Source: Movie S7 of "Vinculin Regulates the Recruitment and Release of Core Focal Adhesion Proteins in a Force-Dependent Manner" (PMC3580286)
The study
The authors express vinculin mutants in cultured cells and test what vinculin does at focal adhesions, the sites linking the extracellular matrix to the actin cytoskeleton, and how mechanical force is involved.

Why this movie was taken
It belongs to the experiments applying cyclic stretch to the substrate. The cells are vinculin-deficient mouse embryonic fibroblasts (MEFvin−/−), each expressing one GFP-tagged construct that labels focal adhesions (grey/white): vinFL (full-length wild type, top left), vinT12 (constitutively active full-length, actin-binding site in the tail exposed, top right) or vin258 (talin-binding D1 head domain only, no actin-binding tail, bottom left). Coloured outlines give the angle between each adhesion's long axis and the stretching axis; the on-screen legend reads blue 0–30°, green 30–60°, red 60–90° (the paper's still figure uses red and blue the other way round). The yellow double arrow is the stretching axis, horizontal. Bottom right: enlarged examples from each cell, apparently the yellow boxes, with arrows and an arrowhead marking single adhesions. The clock runs 00:00 to 02:50, apparently hours:minutes, over 18 frames (about 10 min apart). No scale bar is visible.

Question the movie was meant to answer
Does the orientation of focal adhesions change during cyclic stretching, and does this differ between the vinculin constructs?

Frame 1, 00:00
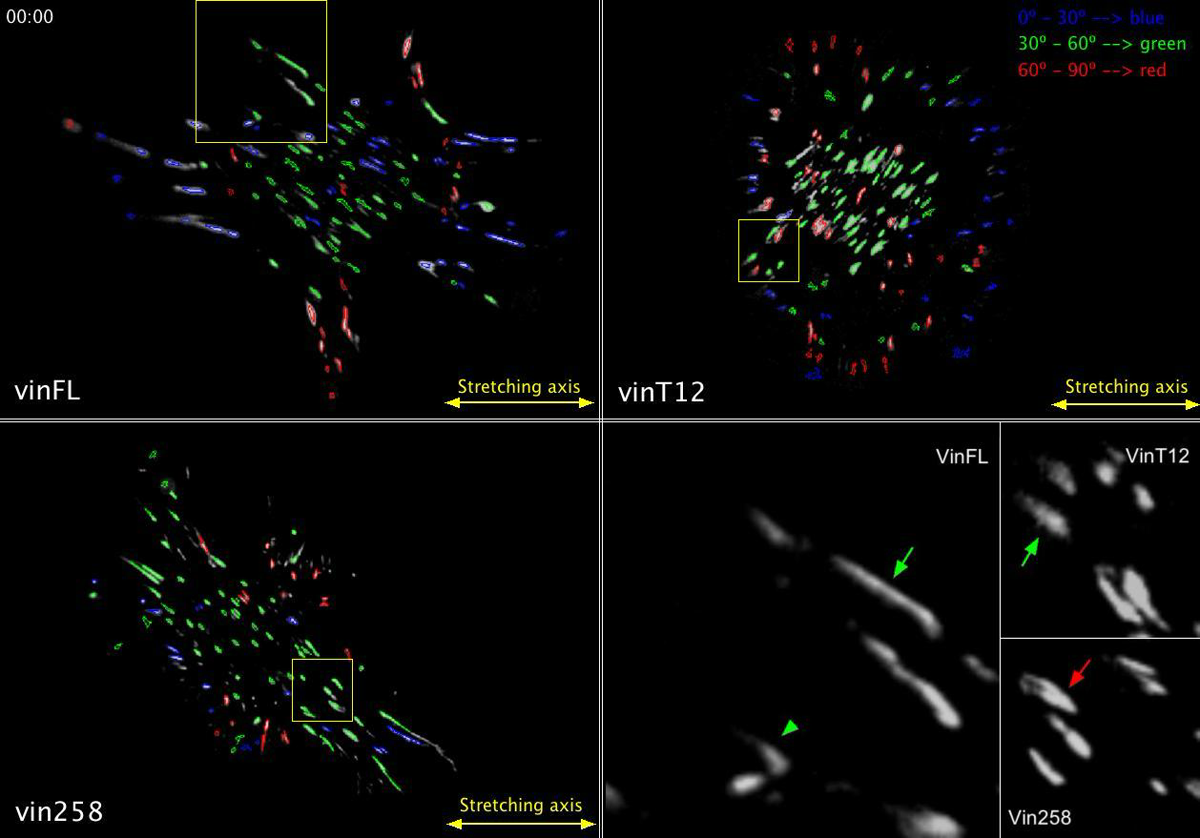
Each fibroblast grips its substrate through focal adhesions, where integrins bind matrix outside and talin inside, and actin bundles pull along the adhesion's long axis. Vinculin binds talin through its head and actin through its tail, so it can strengthen this link and help carry force. These cells lack their own vinculin, so the GFP construct shows the adhesions and is also the only vinculin acting there: vinFL can open and close, vinT12 is held active, and vin258 can bind talin but cannot itself bind actin. In other work, many adherent cells under cyclic stretch turn their stress fibres and adhesions away from the stretching axis; the test is whether this needs vinculin's link to actin.

At the start, adhesion direction mostly follows each cell's own shape, and probably its internal tension. The vinFL cell has adhesions near the stretching axis in its lateral arms and steep ones in its upper and lower extensions. The rounder vinT12 cell has a roughly radial rim around dense, mostly oblique central adhesions. The elongated vin258 cell has mainly oblique adhesions along its body, so talin binding without the tail still allows elongated adhesions. None of the cells shows a common alignment across the stretch yet, and these different starting layouts mean each must be judged against itself.

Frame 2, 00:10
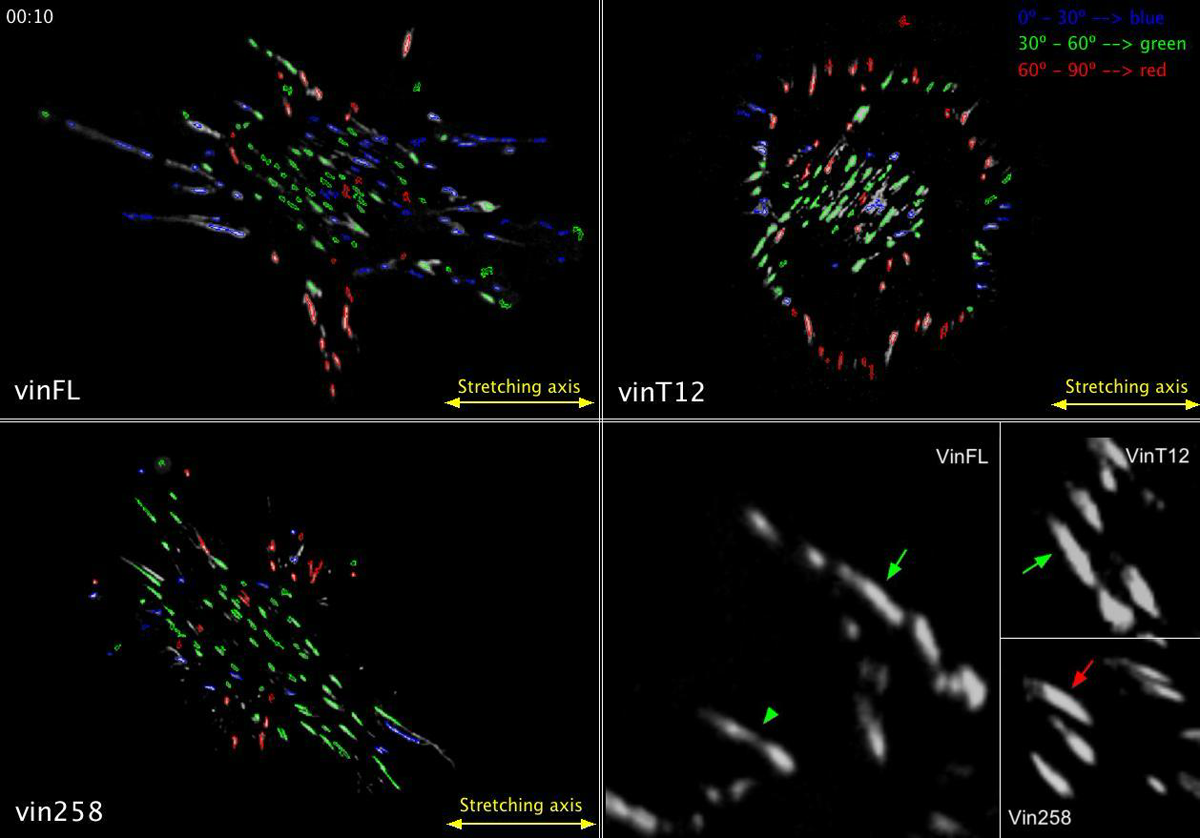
Within ten minutes, the vinFL and vinT12 cells are remodelling their adhesions, while the vin258 cell largely keeps its layout. In the vinFL cell, the long arrowed adhesion breaks into shorter pieces, some of them steeper to the stretch. Its long neighbour gives way to smaller patches, one of them steep, while the arrowhead adhesion lengthens. This looks more like disassembly and regrowth along new lines of tension than rigid turning. The cell still has many adhesions along the stretch in its lateral arms and gains some at one end, so it has not reoriented as a whole.

In the vinT12 cell, the rim sharpens into a ring that already holds fewer adhesions along the stretch. The diffuse arrowed adhesion becomes longer, denser and steeper (from about 40° to nearly 60°), probably by growing under actin pull, although replacement by a new adhesion is possible. The arrowed vin258 adhesion lengthens slightly at nearly the same angle. That early difference fits a need for vinculin's actin link, but one interval in one cell each cannot establish it.

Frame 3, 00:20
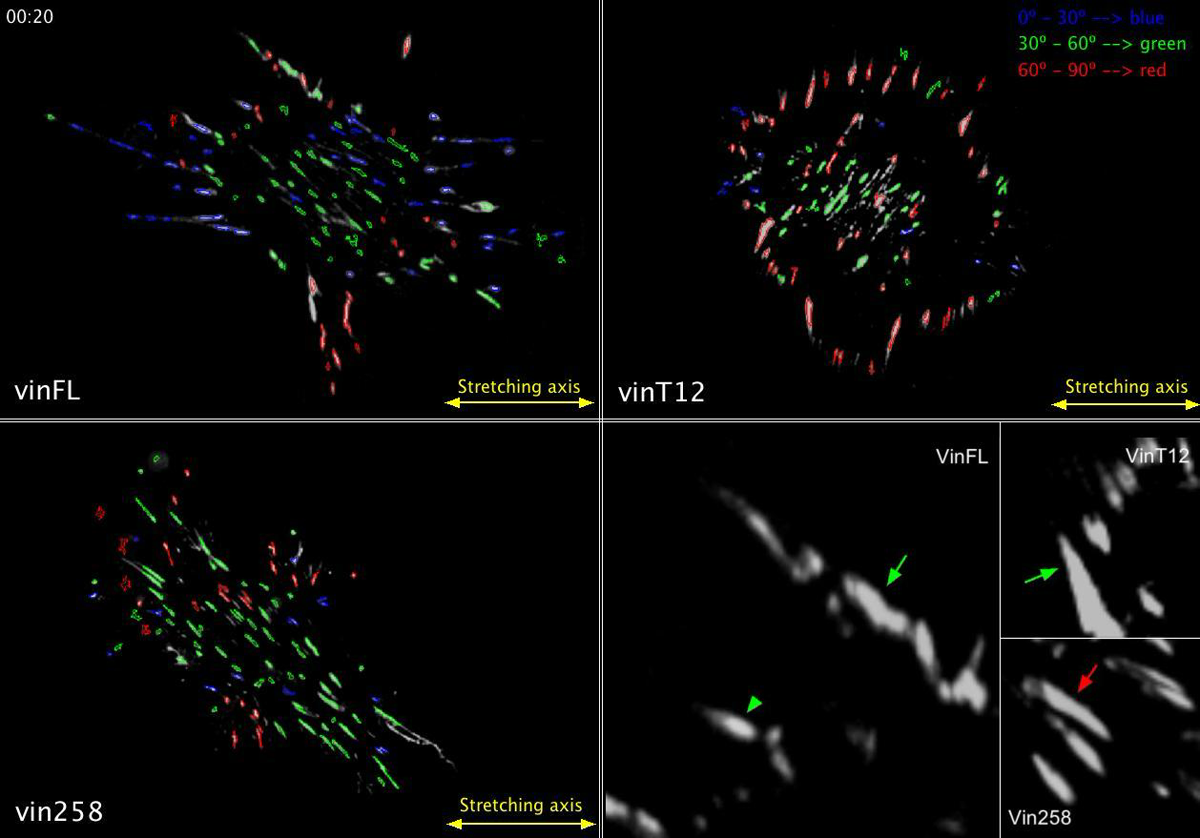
The vinT12 cell is now reorienting most clearly, with selective loss and growth of adhesions across its rim. Several rim adhesions lying near the stretch have gone, mainly on the flanks, while steep ones lengthen. The dense central cluster thins into smaller pieces, and the arrowed adhesion enlarges into a steeper wedge, probably by growing and merging with the patch at its lower end. Held-active vinculin may let adhesions with steep actin bundles keep their load and grow, while those along the stretch are lost.

The vinFL cell keeps remodelling with less net change. Its arrowed adhesion thickens and kinks, the arrowhead adhesion shortens beside a steeper fragment, and the steep patch between them fades, so not every steep adhesion survives. Its arms lose some adhesions along the stretch but keep many.

The arrowed vin258 adhesion lengthens at almost the same angle, so this adhesion can still grow without vinculin's tail; what it does not show is a turn.

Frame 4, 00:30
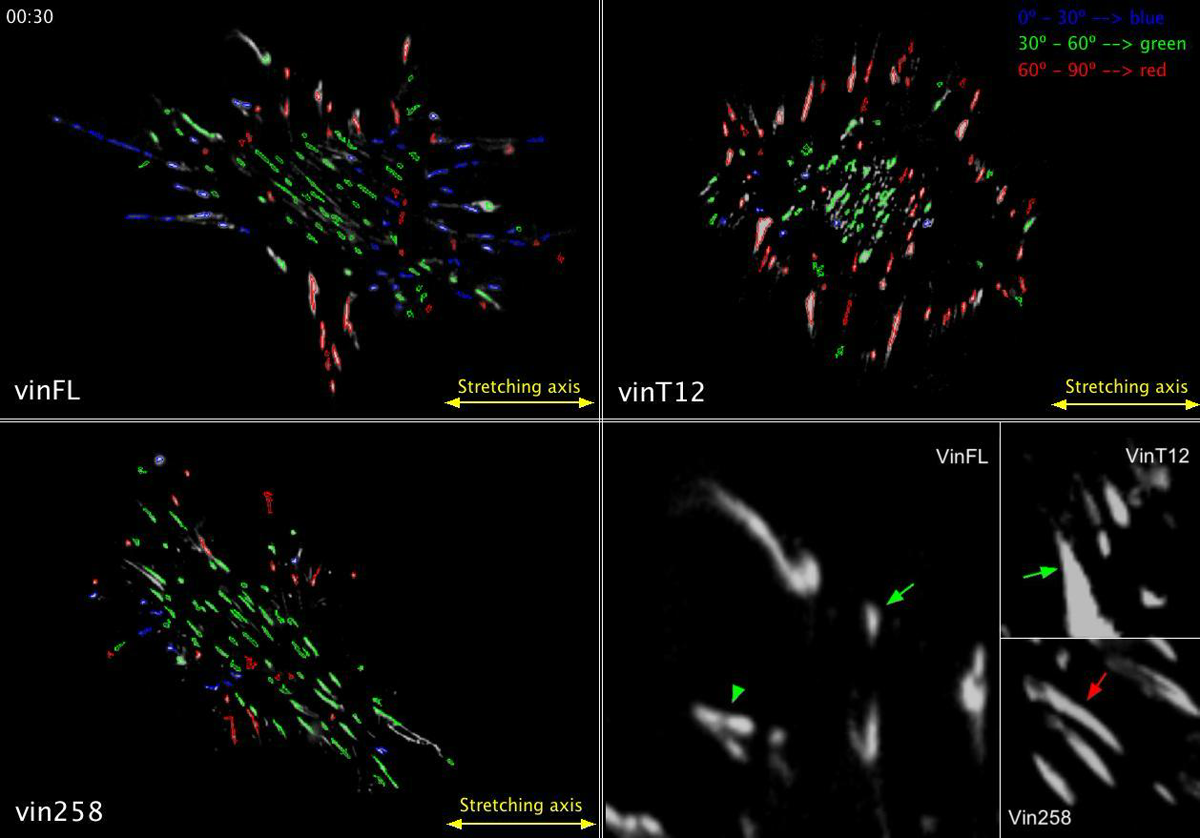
The vinFL cell now reorients locally, by taking down oblique adhesions and building steep ones. Along its upper edge, the inner part of the kinked chain, including most of the arrowed adhesion, disassembles within ten minutes, leaving separate, short adhesions nearly perpendicular to the stretch. The chain's outer end does the opposite, consolidating into one long adhesion at about 45°, so neighbouring sites respond differently. The faded steep patch is bright again, so its loss was temporary or a new adhesion grew there. The arrowhead adhesion forks, with one branch steeper, perhaps as actin pulls along two directions. The lateral arms still hold many adhesions along the stretch.

The vinT12 cell has gone further: its flanks lose most remaining adhesions along the stretch, and steep ones now dominate the rim. Meanwhile its adhesion field has spread about a quarter wider along the stretch since the start, so its adhesions are not simply following the cell's outline. The arrowed wedge persists, suggesting that a steep adhesion can stay stable once established.

The vin258 cell stays mainly oblique and even loses several small steep adhesions at one end. Its arrowed adhesion grows longer and thinner at nearly the same angle, strengthening the contrast, though still in one cell each.

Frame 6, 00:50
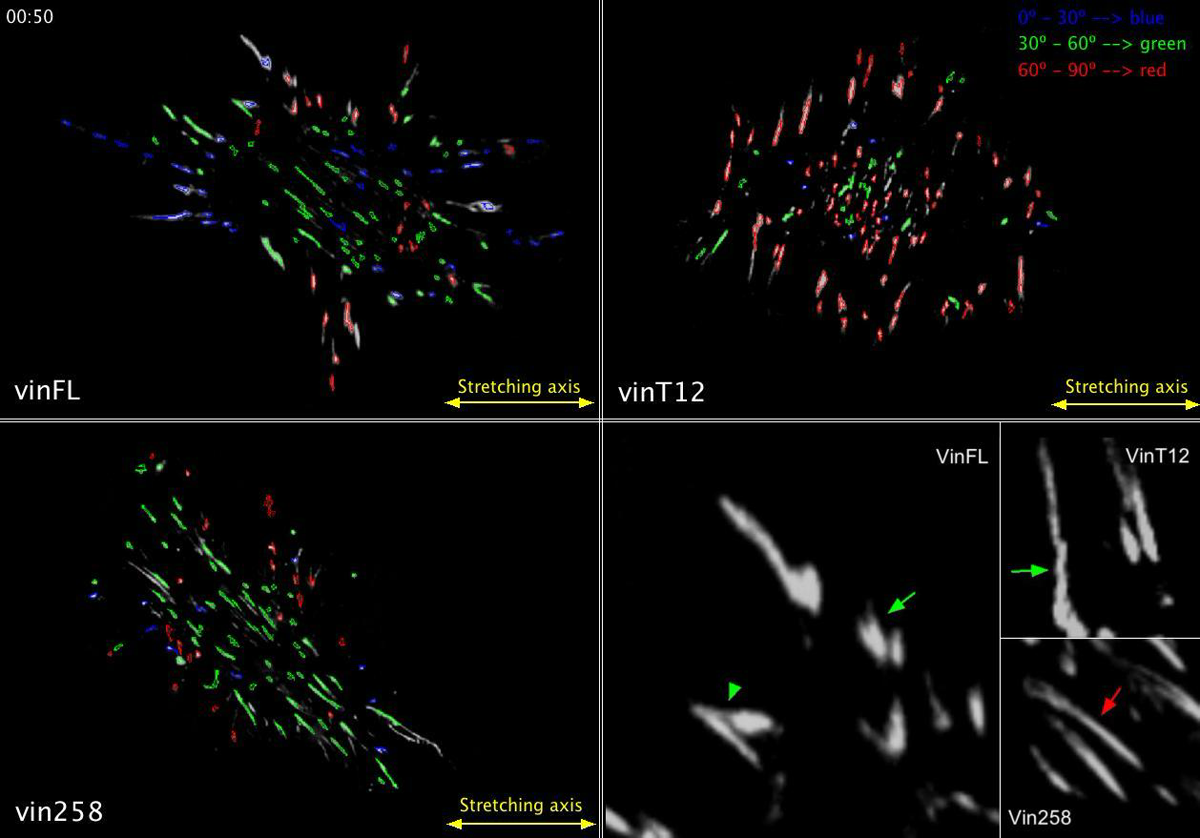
The vinT12 cell's reorientation now reaches its interior: the central cluster, mostly oblique twenty minutes ago, has become sparser, with many steep adhesions. Most of this change came in the first ten minutes, too fast and piecemeal for the whole cell turning; selective turnover on realigned actin bundles is the likelier route. The arrowed wedge slims as a new steep adhesion forms just beyond it, and the two join into one long, thin line. So the steep direction is stable, but the adhesion itself keeps remodelling, which qualifies my earlier remark. A few oblique adhesions still form at one flank.

The vinFL cell's arrowed site goes from one short steep adhesion to a close pair, and the arrowhead adhesion's fork lengthens along its oblique branch, so its local remodelling has mixed directions. Its arms thin out but keep adhesions along the stretch.

The vin258 cell gains some small steep adhesions along one side and loses others, yet its body stays oblique. Its arrowed adhesion keeps lengthening as it thins, and is now more than twice its starting length with hardly any change in angle, so this adhesion can extend without realigning.

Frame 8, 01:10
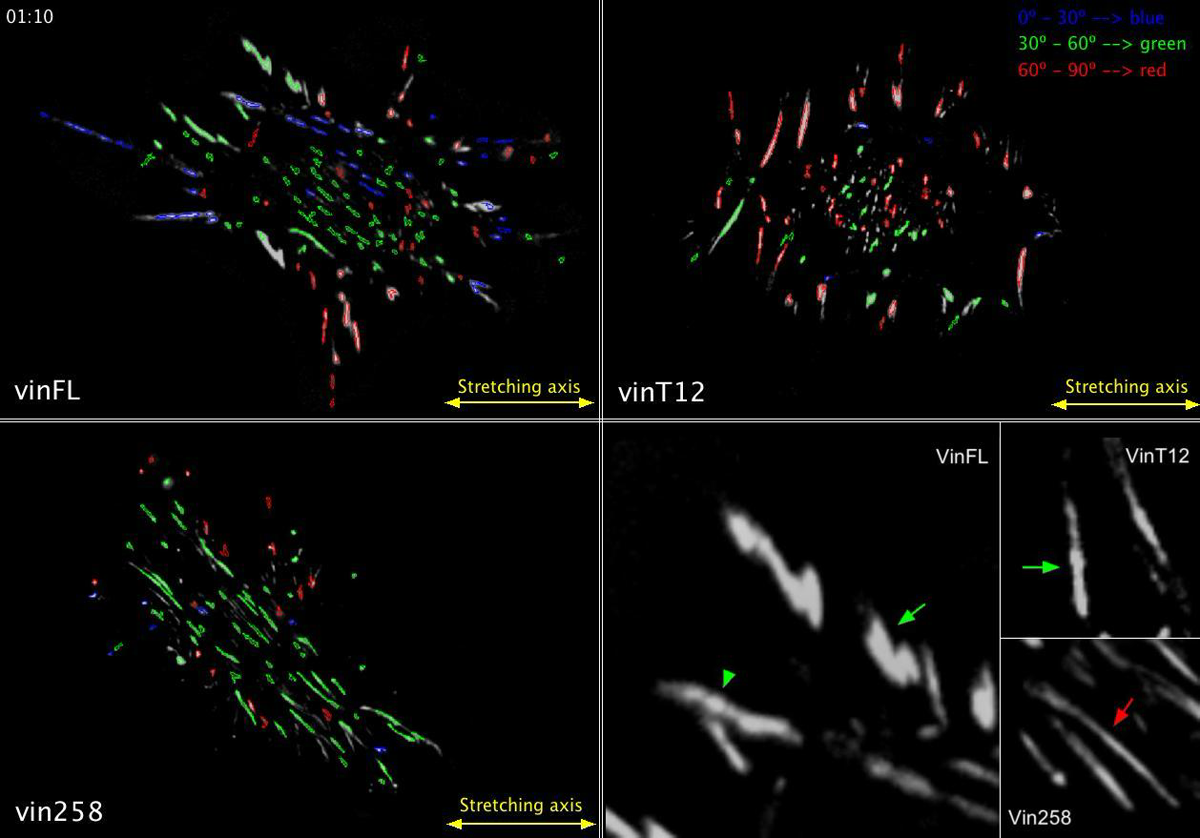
The vinFL cell is building new adhesions close to the stretching axis, so its remodelling now partly runs against reorientation. A row of shallow adhesions appears across its upper body, already present by 01:00, and faint, shallow streaks replace the steep patch below the arrowed site. The arrowhead adhesion extends along its shallow branch while its oblique branch becomes a separate piece. Probably a new actin bundle is loading this region along the cell's own long arms, competing with the stretch response. Yet the arrowed pair enlarges and joins into one thicker, steep-to-oblique adhesion, so both directions coexist nearby.

The vinT12 cell keeps its steep bias while losing adhesions, especially along its lower and far-flank rim. The arrowed line shortens at both ends without turning, and some remaining lower-rim adhesions are oblique, so even held-active vinculin does not make steep adhesions permanent.

The vin258 cell remains oblique. Its arrowed adhesion stays long and thin at the same angle.

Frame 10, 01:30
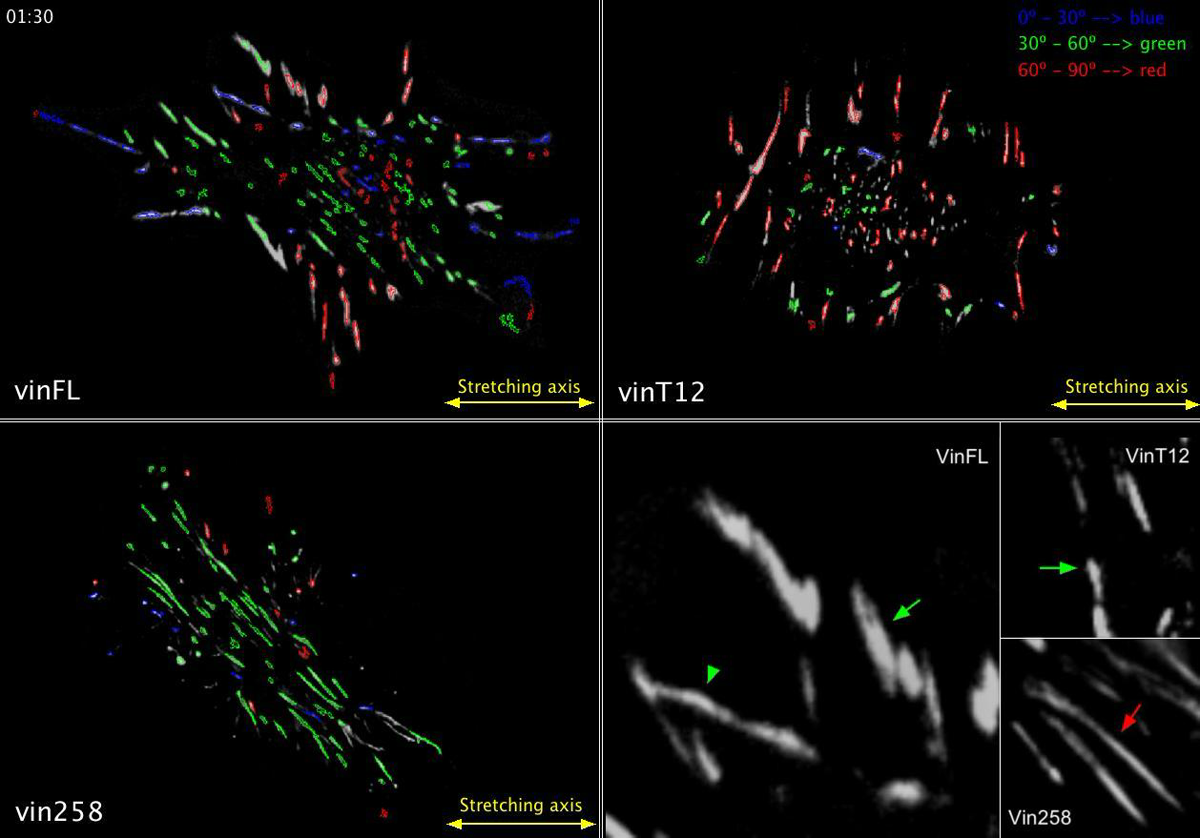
The vinFL cell now drops part of the shallow programme I described at 01:10: most of the shallow row across its upper body has gone, so that bundle was short-lived or lost its load. Shallow adhesions persist in its arms, including long ones at the far end, so directional remodelling remains regional. At the arrowed site, the merged adhesion lengthens and separates into parallel steep pieces, and the thin steep adhesion already beside it lengthens. A new thin steep adhesion assembles below the long oblique neighbour. The arrowhead adhesion nevertheless extends into a longer, thinner shallow line, probably under tension from a different actin bundle.

The vinT12 cell continues to favour steep adhesions. On one flank, adhesions that were separate and partly oblique form one long steep line within ten minutes, and a steep pair forms on the opposite flank. Its upper rim draws inward, and the arrowed adhesion loses one end and fragments without turning away from steep.

The vin258 cell has become more uniformly oblique than at the start, so its adhesions reinforce the original direction; the arrowed one holds its angle.

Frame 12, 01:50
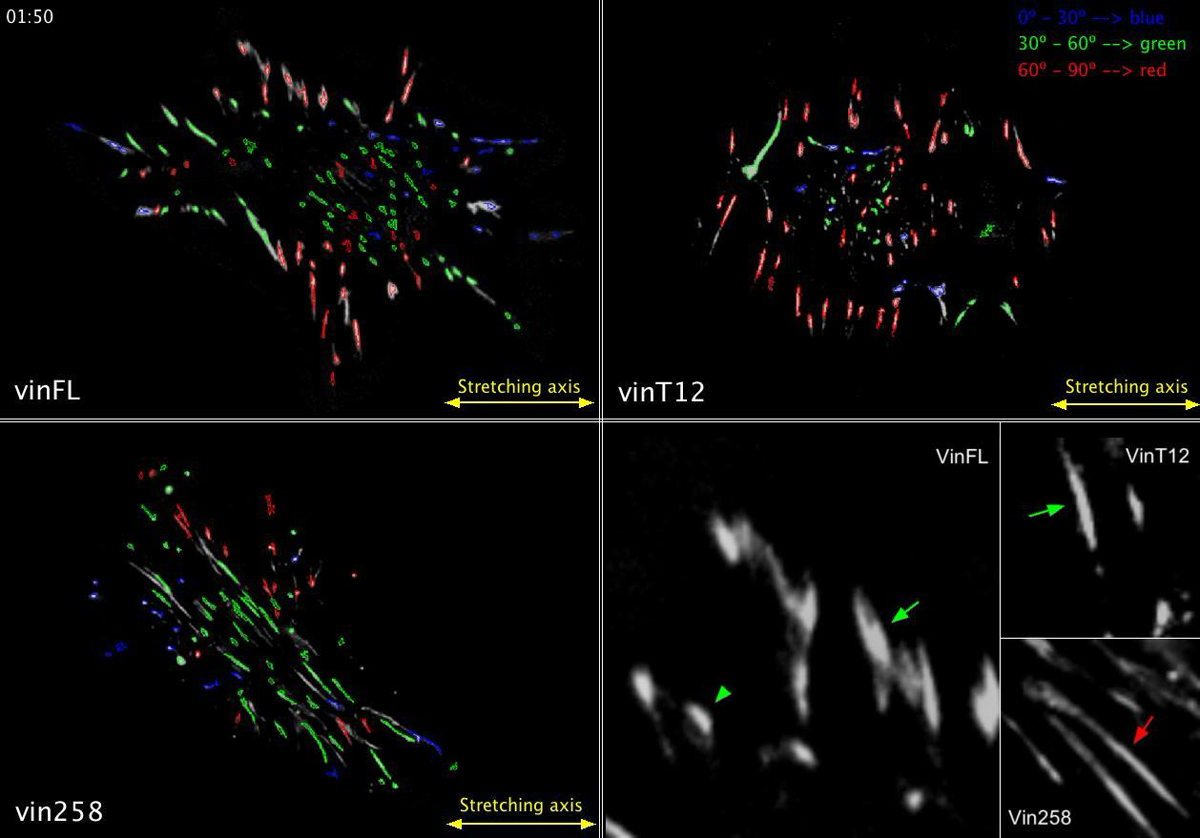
The vinFL cell now clears much of the shallow line I highlighted at 01:30: the arrowhead adhesion breaks up within ten minutes and ends as two compact, steeper patches. That bundle has probably lost its load. Nearby, a long oblique adhesion thins through its middle while its lower end joins a growing steep adhesion, so direction changes by dismantling one part and reinforcing another. The arrowed group stays steep. Shallow adhesions in the arms shorten or fade, in one arm mainly within the last ten minutes, but some remain.

The vinT12 cell sharpens its lower rim into a row of short, steep adhesions, although shallow and oblique ones form farther along that edge. Shallow adhesions also line up along the upper side of the central cluster, so its alignment is starting to loosen. Its arrowed fragment disappears while the thin piece above it grows into a solid steep line, so the direction outlasts the individual adhesion. The long flank line loses its lower part, leaving an oblique wedge.

The vin258 cell gains a few steep adhesions at one end, but its body and arrowed adhesion remain oblique.

